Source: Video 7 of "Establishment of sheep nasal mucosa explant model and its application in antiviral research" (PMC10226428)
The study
The authors cut 8 mm discs of nasal mucosa from healthy 6-month-old lambs, culture them mucosal side up on transwell membranes at an air-liquid interface (37°C, 5% CO2, medium changed daily), check the state of the tissue over days, and then use the explants for infection and antiviral tests.

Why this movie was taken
It appears to belong to the basic checks of the cultured tissue. At different culture times an explant was folded so that its ciliated surface faced outward, and the folded position was filmed by optical (light) microscopy. No stain or fluorescent marker is described for this imaging. There is a single panel with no labels. The file has 150 frames; frame interval, playback speed, magnification and scale are not given. The caption is empty, so the culture time is unsure; other assays sampled 6 h and 1, 2, 3, 5, 7, 9 and 11 days, and file order might suggest a late one. No infection or treatment is indicated.

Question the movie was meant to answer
Is there ciliary movement along the folded edge of the explant at this culture time, and if so, where and how does it look?

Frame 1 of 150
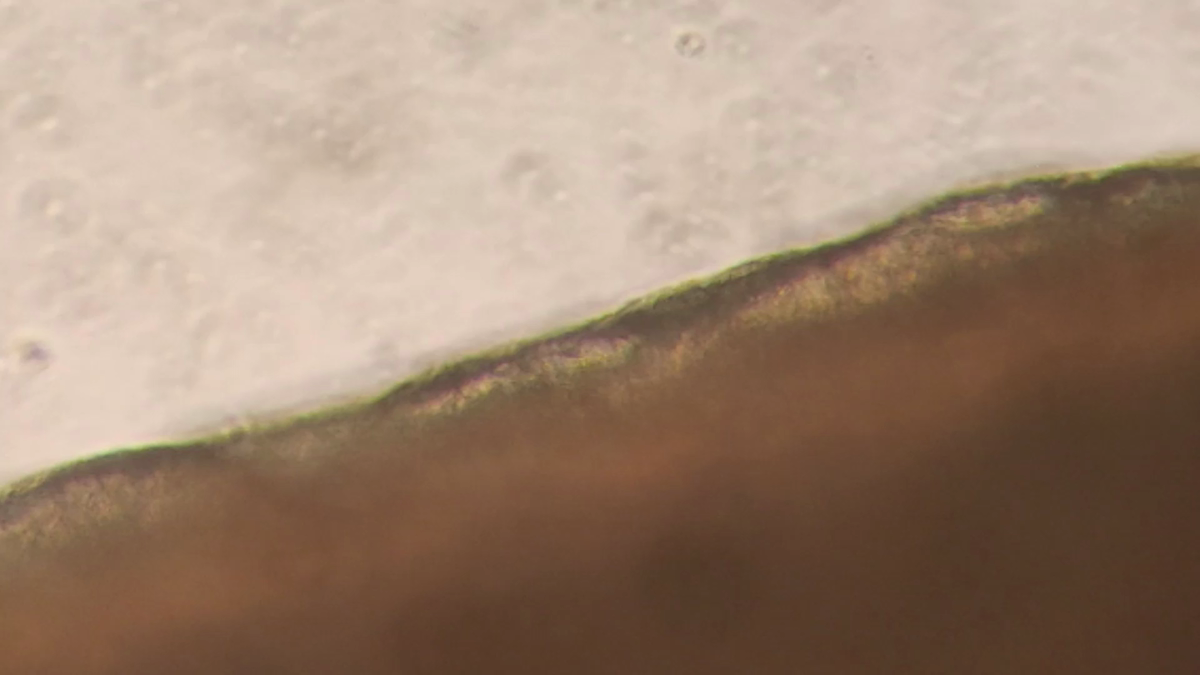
The nasal mucosa is folded so that its airway-facing epithelium lies along the rim, with the thick, opaque bulk of the explant (probably mostly lamina propria, with its connective tissue, glands and vessels) behind it. In sheep, as in other mammals, this pseudostratified epithelium mixes multiciliated cells with mucus-secreting goblet cells above basal progenitors. Each multiciliated cell carries a couple of hundred motile cilia, whose axonemal dyneins burn ATP to slide microtubule doublets and bend the shaft, typically around ten times a second. Neighbouring cilia beat in metachronal waves that move mucus and trapped particles. Persistent beating would therefore show that cells in the explant still have energy, intact axonemes and apical attachment.

For now, the epithelium keeps a smooth, unbroken free edge, with no obvious gaps or sloughing sheets at this resolution, so the surface appears structurally preserved. A faint, hazy fringe lies just outside parts of the rim. It could be the ciliary layer, blurred by beating, but adherent mucus or an out-of-focus edge would look similar. Individual cilia are not resolved, and one frame cannot reveal beating. Small particles, perhaps shed cells or mucus fragments, sit in the fluid outside; their later movement could reveal flow driven by cilia.

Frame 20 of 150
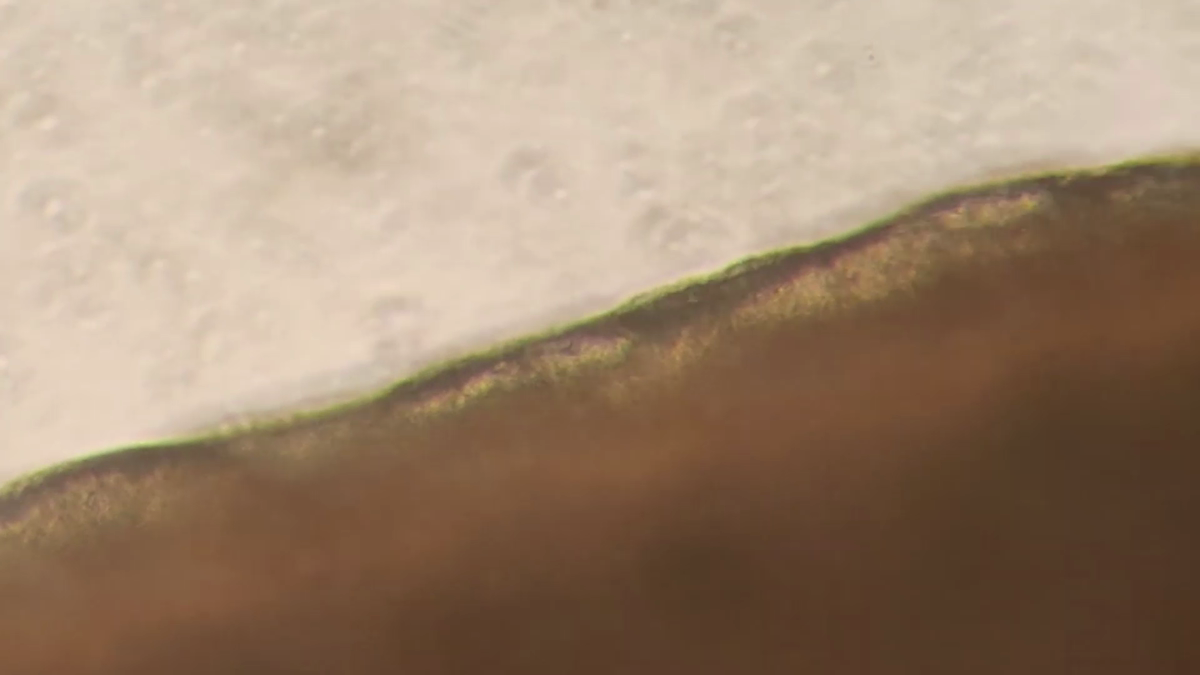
The explant is bathed in a directed current along its epithelium, most likely driven by beating cilia. One particle, probably a shed cell or mucus fragment, travels steadily beside the rim, moving somewhat closer to it and blurring as it changes depth. A second, farther out, moves the same way and leaves the field early. The tissue stays in place, so stage drift does not explain this transport.

The nearer particle seems to move faster, as expected if the cilia are the pump: in other airway epithelia, aligned effective strokes drag fluid one way, and speed falls with distance. Two particles at uncertain depths are weak evidence, and residual or thermal currents remain possible. The fringe over the epithelium varies slightly between frames, consistent with beating, but individual strokes are not resolved.

Most of the mottled background marks stay fixed, so they are not freely suspended debris, as the first note may have implied.

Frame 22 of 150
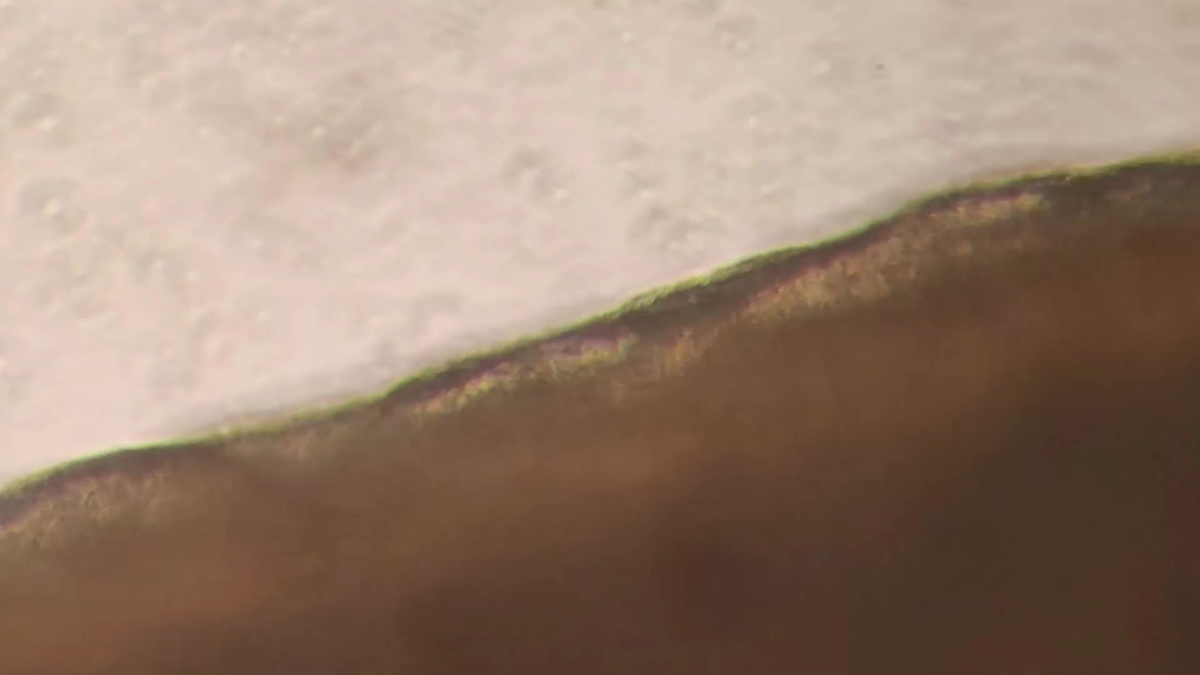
The fluid close to the epithelium keeps streaming toward the upper end of the rim over these two frames. The blurred body that has travelled beside the mucosa since the first frame takes two more steps of the same length and comes closer still, while the tissue holds still. Steady steps are what many out-of-phase ciliary strokes would give, because their pushes average into continuous flow.

The tiny dark speck well away from the surface jumps as the whole field shifts in brightness and tint. It probably lies on the optics rather than in the fluid, so it says nothing about inflow or settling. The same camera adjustment means the darker tissue is not a change in its health. The haze outside the rim varies only slightly, and the epithelium keeps its edge without sloughing or contracting; individual strokes remain unresolved.

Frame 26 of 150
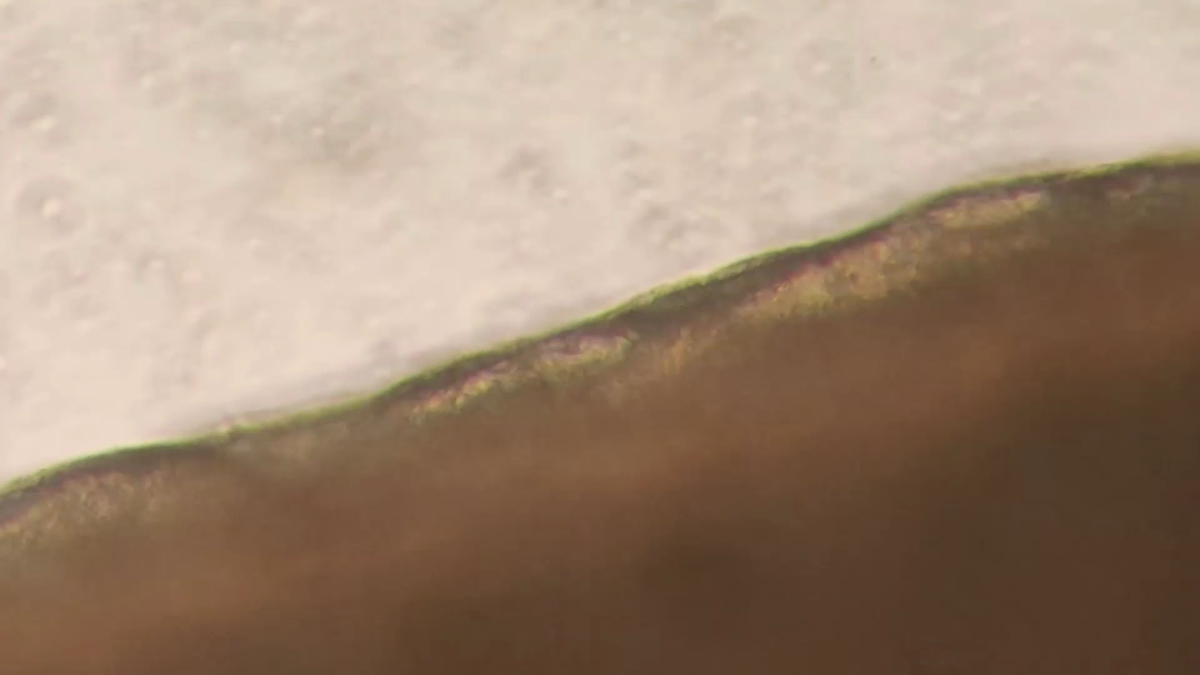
The ciliated surface flickers along a short stretch of apical edge near the upper end of the rim, where fine bright glints change from frame to frame while the epithelium beneath keeps its outline. Similar flicker marks other patches of the edge, including a granular tuft on the lower part, and it is no stronger here than before. A nearly straight stretch toward the lower end has an equally sharp edge but flickers much less, so image jitter or compression cannot explain the patches. Beating cilia are the likeliest cause, although trembling mucus held by the cells could look similar.

The current still runs toward the upper end. The blurred body nears the middle of the rim, about to overlap the apical edge, and a fainter body farther out moves the same way. Convergence on the tissue could be fluid drawn toward the surface or only a path seen in projection. The rim neither contracts nor sheds tissue.

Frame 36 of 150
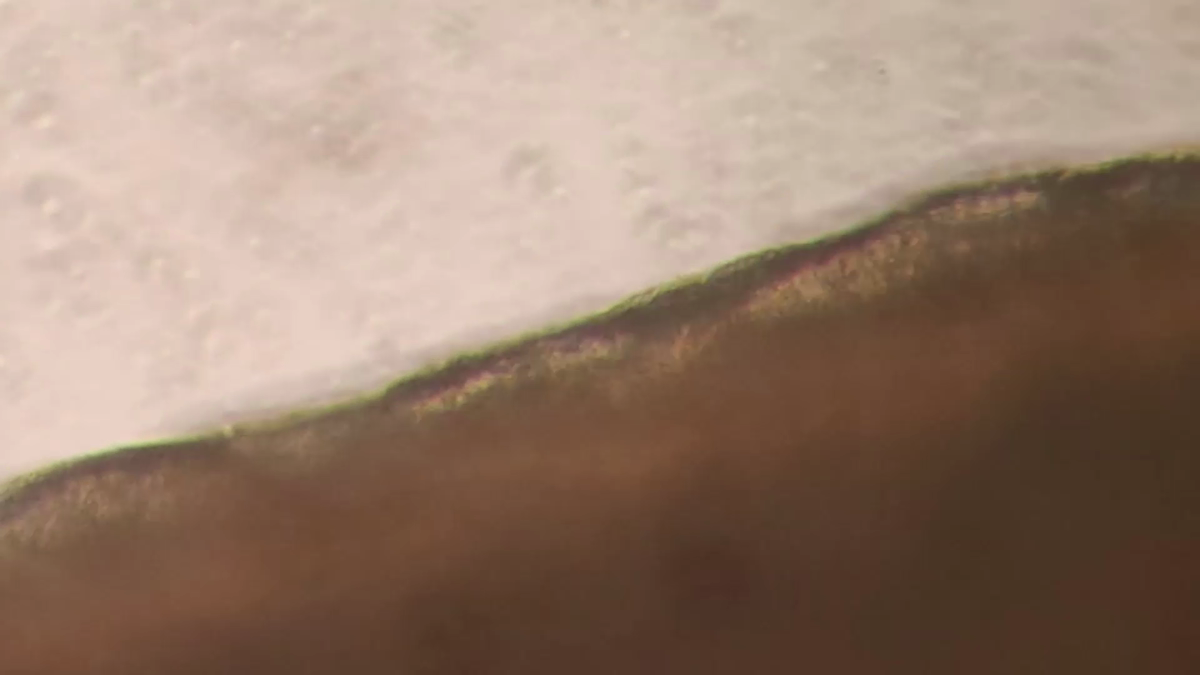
The ciliated epithelium probably drives the fluid right up to its surface. The blurred body that has been approaching reaches the middle of the rim at about frame 28, overlaps the apical edge and slides along it toward the upper end as a dark crescent, without slowing, until it can no longer be told from the edge. A passive wall holds back the fluid touching it, so undiminished transport there favours moving cilia over a current merely passing by. The body is out of focus, however, and may have crossed above or below the edge rather than touched it.

A second, larger blurred body enters off the lower rim from about frame 27. It drifts more slowly toward the upper end and away from the tissue, so fluid farther out or at another depth follows a diverging path. A fainter body between them also moves toward the upper end.

Glints along the apical edge keep changing in place. The abrupt shift of the whole image at the end is not a change in beating, and the epithelium holds its contour.

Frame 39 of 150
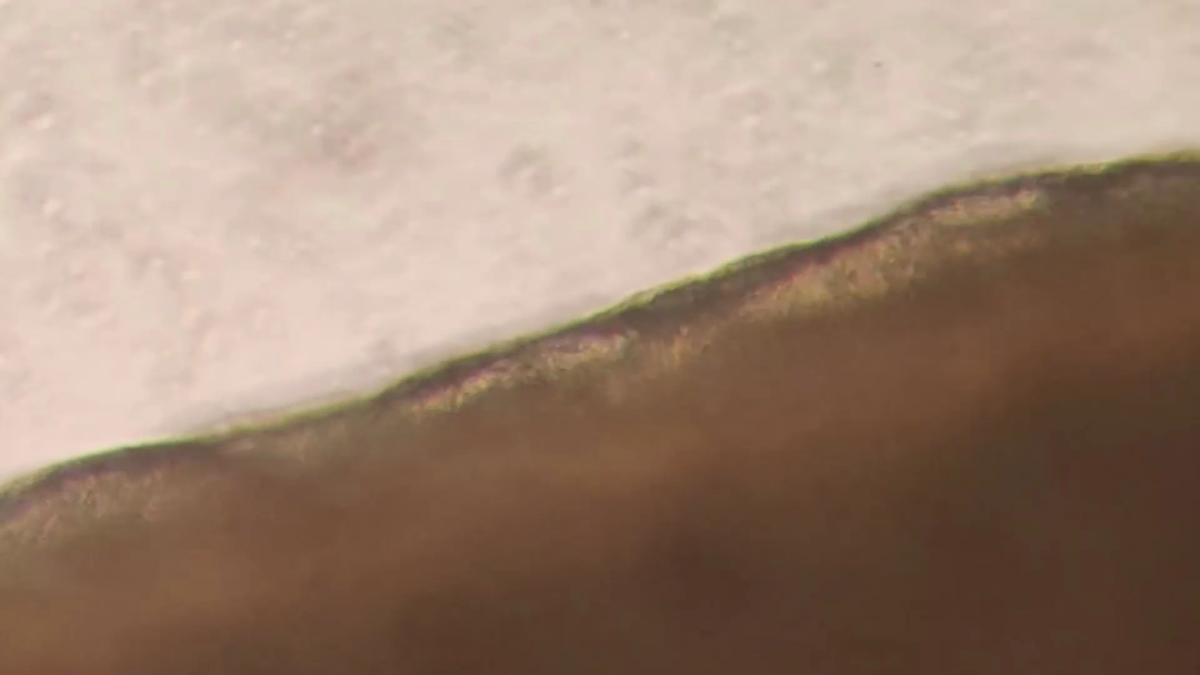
The fluid off the epithelium keeps a steady direction even in these few frames. A large blurred body off the lower rim moves toward the upper end while climbing away from the tissue, and a fainter one nearer the middle moves toward the upper end roughly twice as fast. Their different paths suggest layers of fluid at different depths or distances from one ciliary pump, rather than random drift. The tiny dark speck does not follow either body, as expected if it lies on the optics.

At the apical edge, glints near the upper end keep changing shape without progressing along it. Cilia beating nearly as fast as the sampling, or mucus trembling on them, could do this. The bright layer beneath also changes as the image settles after its shift, so no metachronal wave can be claimed. The epithelium keeps its contour, without shedding or contraction.

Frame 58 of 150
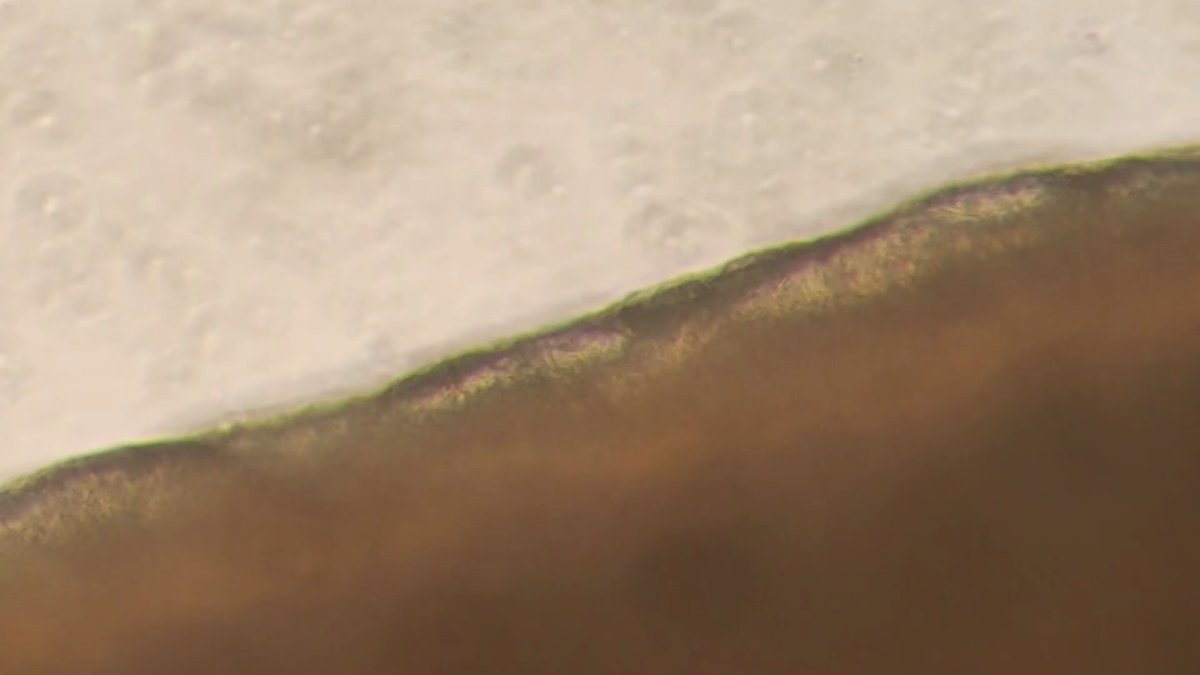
The fluid off the epithelium carries two bodies toward the upper end of the rim, at speeds that differ with position. One passes opposite the upper half, closing on the tissue, and sharpens from a faint ring into a small ragged body as it enters the focal plane. The other, a large blurred ring off the lower rim and farther from the tissue, moves about 40% slower and climbs steadily away from it. In nasal cells beating in open fluid, beads travel fastest closest to the ciliated edge [PMC5510807], so this contrast fits ciliary pumping, though depths are unknown. The diverging ring could follow the outer part of a recirculating flow.

The sharpening body passes straight across the tiny dark speck without displacing it, which supports the speck being on the optics. Glints along the apical edge, especially near the upper end, keep appearing and fading in the same places, as expected of cilia anchored to their cells rather than loose mucus being carried off. Individual strokes and a metachronal wave remain unresolved. The epithelium keeps its contour without visible shedding.

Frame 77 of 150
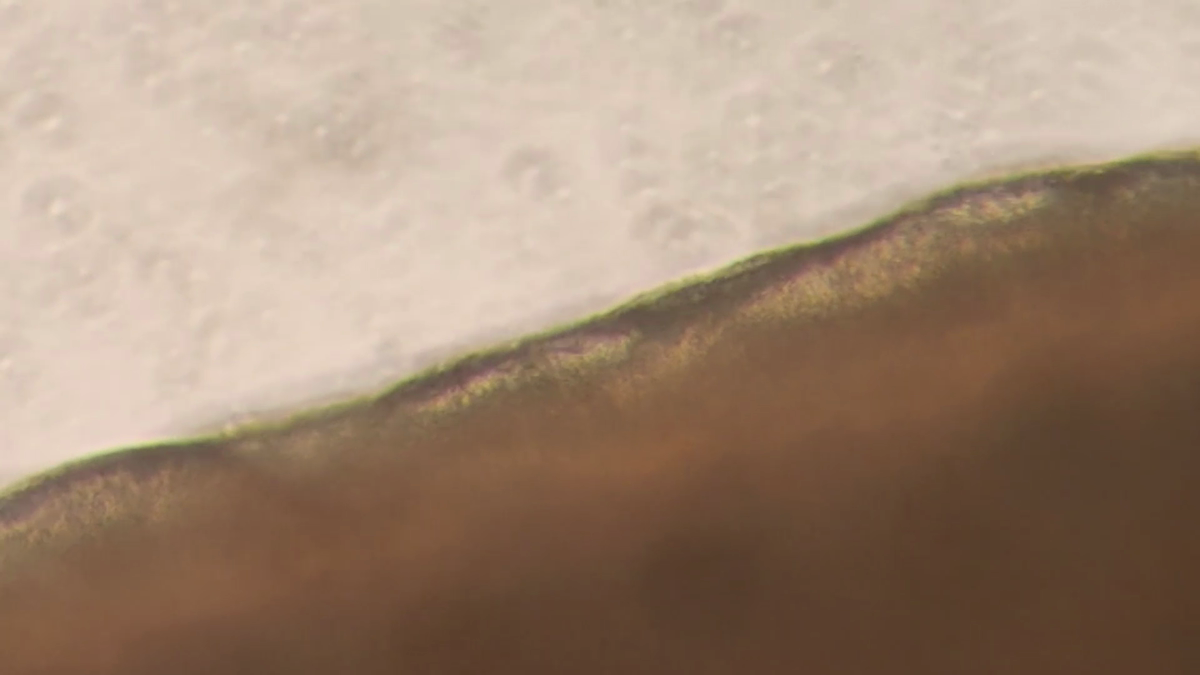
The fluid along the epithelium keeps flowing toward the upper end of the rim. The body that has sharpened leaves past the upper end within a few frames, and the slower outer ring finally drifts out of view, still heading away from the tissue. Late in the interval a small compact body comes into view just off the upper rim, closer to the epithelium than most earlier ones, and moves the same way. A faint, very defocused ring farther out also advances, more slowly. No body moves toward the lower end, so this field shows no return flow.

Midway along the rim, a bright patch just inside the edge keeps changing texture in place, and a second one near the upper end flickers more strongly. A folded mucosa can show its ciliated face obliquely behind the rim, so these patches are probably beating cilia or mucus trembling on them. Other parts of the bright layer change only slowly, as an imaging effect would. Strokes remain unresolved, and the epithelium keeps its contour without visible shedding.

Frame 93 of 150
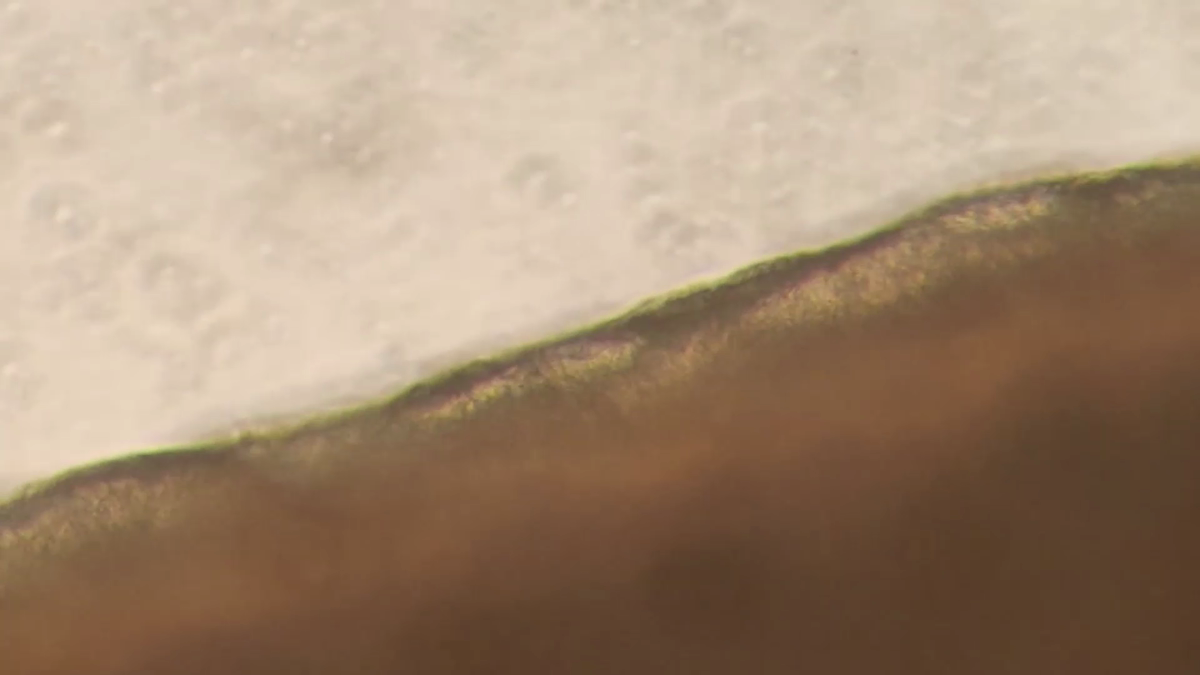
The epithelium is probably still pumping, because fluid very near its surface moves as fast as any seen so far. The small compact body runs parallel to the upper rim, only a short way off the edge, and is gone by about frame 88. A current merely passing a passive wall would be slowest there, so this is good evidence that the surface itself moves the fluid, provided the body lies at the depth of the rim.

A large blurred ring enters opposite the lower rim at about frame 79 and advances toward the upper end, at first more slowly than the compact body and farther from the tissue. Another faint ring creeps the same way farther out. That ordering fits speed falling with distance from a ciliary pump, although depth could contribute.

The bright patch midway along the rim again changes texture without moving along the edge. The late slow change in it accompanies a shift in the whole image and should not be read as beating. The epithelium keeps its contour, with no visible shedding, and strokes remain unresolved.

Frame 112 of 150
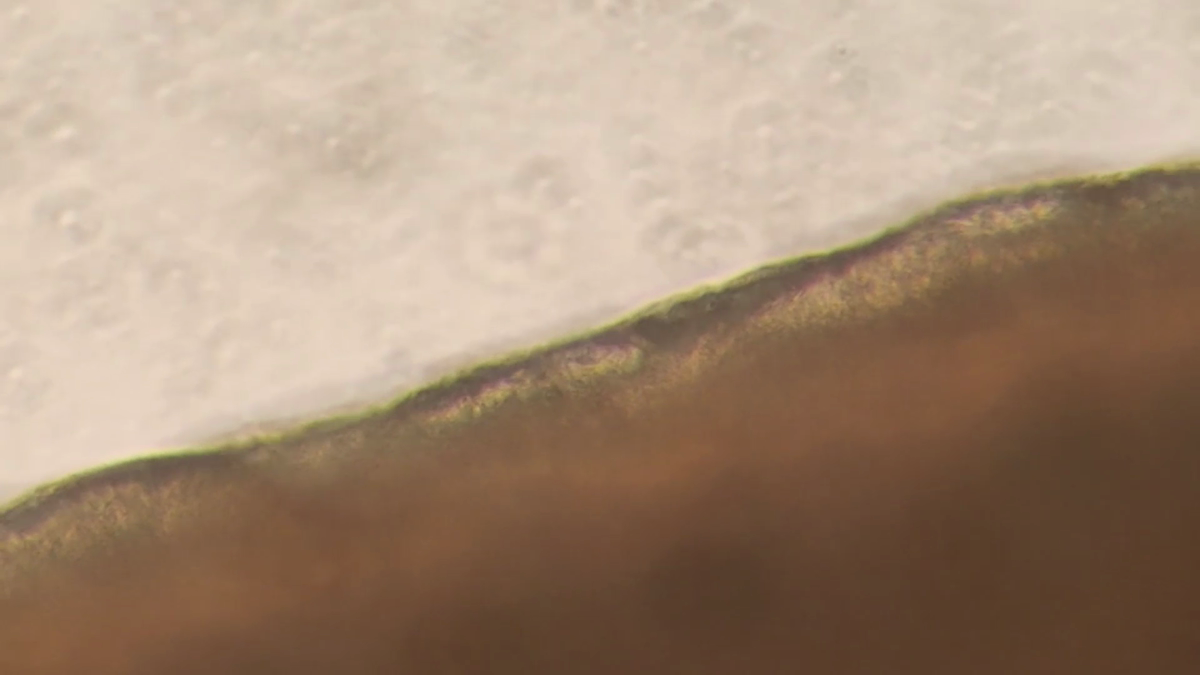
The fluid beside the epithelium carries the large ring-like body continuously toward the upper end of the rim, so the current is sustained through the whole interval. The body is probably a shed cell or mucus fragment out of focus. It speeds up by about a third as it closes on the tissue, from well off the lower rim to about two thirds of its earlier distance. One body accelerating as it nears the surface is better evidence for a pump at the surface than comparing different bodies, although a change in depth could also change its speed.

Near the end, another faint, larger ring enters farther out and starts moving the same way. No body goes back toward the lower end.

On the lower rim, a tuft-like stretch of apical edge changes its serrated outline almost every frame while staying put, as bundles of beating cilia would. Its signal tends to alternate with a period of two to three frames, so it is close to the sampling limit and whole strokes cannot be followed. The midway patch also flickers in place, and the epithelium keeps its contour.

